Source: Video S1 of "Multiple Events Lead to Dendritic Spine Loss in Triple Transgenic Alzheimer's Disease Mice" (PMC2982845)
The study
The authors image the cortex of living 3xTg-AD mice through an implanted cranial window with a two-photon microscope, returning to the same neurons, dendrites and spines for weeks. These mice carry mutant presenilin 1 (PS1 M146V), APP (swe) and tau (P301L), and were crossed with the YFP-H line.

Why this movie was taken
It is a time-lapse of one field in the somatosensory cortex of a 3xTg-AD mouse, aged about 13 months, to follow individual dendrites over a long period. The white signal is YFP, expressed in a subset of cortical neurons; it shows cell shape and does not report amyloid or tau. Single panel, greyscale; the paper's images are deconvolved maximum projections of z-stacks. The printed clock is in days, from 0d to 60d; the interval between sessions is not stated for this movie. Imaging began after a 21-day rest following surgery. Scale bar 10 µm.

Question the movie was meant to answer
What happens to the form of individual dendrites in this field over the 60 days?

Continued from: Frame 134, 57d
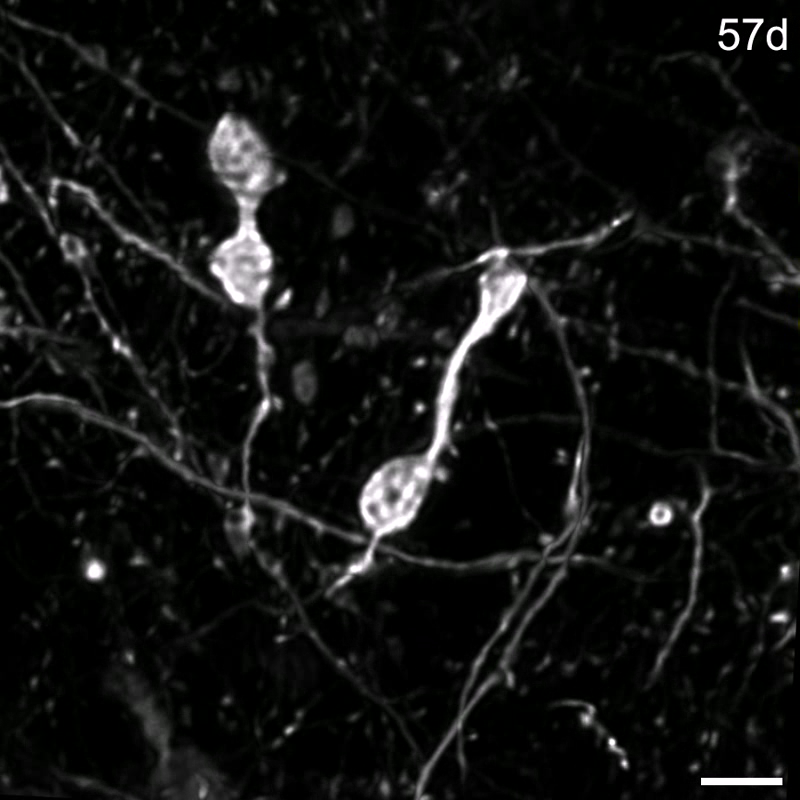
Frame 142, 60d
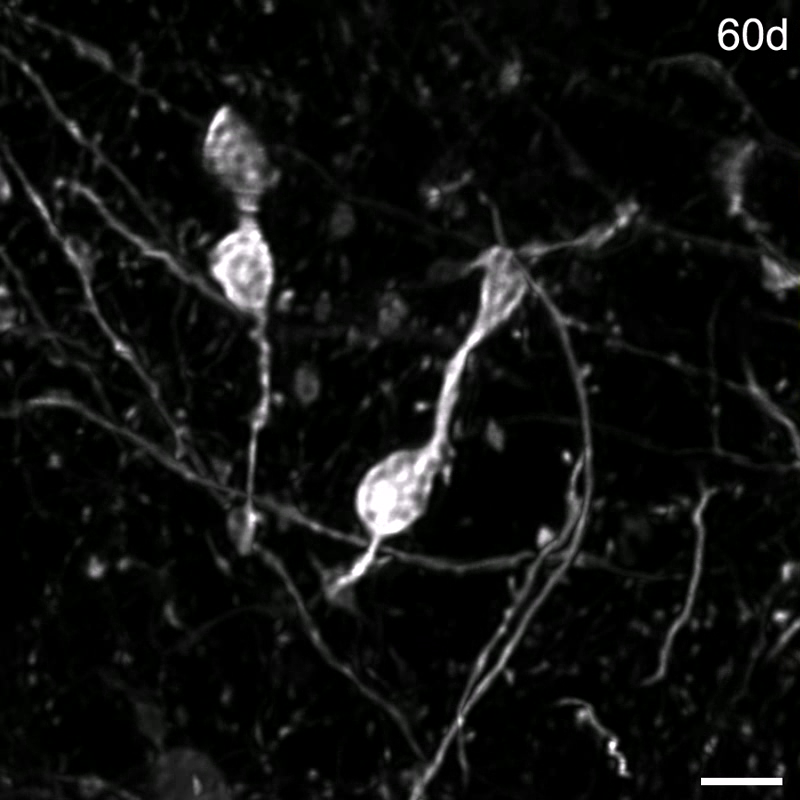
The dystrophic neurites end the series swollen but still connected, and their contents keep rearranging. On the kinked process, the lower bulb is about 8 µm wide, and a bright central mass and finer mottling have replaced several large dark pockets. Organelles or vacuoles have probably dispersed or moved aside, letting cytosol fill their space, although pockets could lie hidden behind the bright mass. The upper bulb has lengthened, dimmed and become streaky as the shaft slims slightly, so its cytosol may be more dilute or displaced by internal material; depth could also dim it.

The upright process keeps its main bulb, while its cap and neck have faded. The thin upper-right branch keeps its faint cap, and on the neurite below it a wedge-shaped swelling has filled out again at the site of its earlier bulb. The lower-left process ends with a dim bulb at least 6 µm wide, cut off by the edge of the field.

The central dendrite remains continuous and unswollen; it is about half as bright as at day 0, but so are other unswollen shafts. Over 60 days, then, selected neurites developed large, recurrent dystrophies while a close neighbour kept its form; YFP cannot reveal whether amyloid, tau or another stress caused this.

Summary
YFP-filled cortical neurons send dendrites and axons through this field. Microtubules hold these processes open and carry cargo, so an even shaft suggests working transport. At day 0 most neurites were slender and continuous. From day 4 a few swelled focally. The kinked process formed a bulb, lost it, then formed a hollow ring at its bend by day 19. The upright process farther to its left made a spindle swelling by day 12, shrank it by day 19, and carried several swellings by day 33. The thin upright between them was reduced to beads from day 29, though faint threads later joined some of them.

By day 47, large swellings held at both ends of the kinked process's shaft and at two sites on the upright one; these persisted to day 60, when the largest were about 8 µm wide. A dimmer lower-left process swelled too, from about day 26. YFP-poor pockets inside the bulbs probably mark stalled organelles or vacuoles. The central dendrite stayed continuous, close to 1 µm wide, without large bulbs. It lost about half its brightness, but so did other unswollen shafts, so this is probably depth or signal.

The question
The movie answers this partly. Selected neurites progressively become dystrophic: they swell, partly recover, and swell again until large bulbs persist, as days 0, 19, 33, 47 and 60 show. The beaded upright may be partly fragmented, but its bodies persist and some threads remain. Neighbouring shafts, including the central dendrite, keep their course without such bulbs, so the arbors do not collapse together. The change in form is clear. The cause is not, because YFP reveals neither amyloid nor tau and no control mouse is shown. Repeated fusiform swellings occur on apical dendrites in human tauopathy without amyloid deposits (PMC7750631), while near plaques in other mice axons swell and regress (PMC5296955), so shape alone cannot choose. Nor can it prove that every swollen neurite is a dendrite, and one field cannot show how common this is.

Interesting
First, swellings shrink and return at the same places within days (kinked bend, days 19–36; upright process, days 12–29). One bulb at the right collapsed by day 33 and only partly refilled by day 36. Fixed weak spots may repeatedly block transport; axonal swellings near plaques can also re-form at the same point (PMC5296955). I am fairly confident of the recurrence, less of the cause. Imaging labelled mitochondria or lysosomes alongside YFP, every few hours, would test it.

Second, the bulbs hold rounded YFP-poor pockets that rearrange (days 47–60). Autophagic vesicles or vacuoles are likely, as plaque-associated dystrophic axons are packed with multilamellar vesicles and lack microtubules (PMC4947125). I am only moderately sure, since deconvolution can exaggerate edges. Electron microscopy of the same bulbs, or an LC3 or LAMP1 reporter, could identify them.

Third, one spine-like protrusion on the upright process keeps its place from day 0 to day 43 while the shaft around it swells and thins; from day 47 its head looks separate from the shaft. A spine may therefore outlast the first swellings and lose its visible neck later, which would also favour a dendrite. My confidence is low, as this is one protrusion in a projection. Counting spines in the original stacks, on swollen and unswollen shafts and in control mice, with a PSD-95 label, would test this.

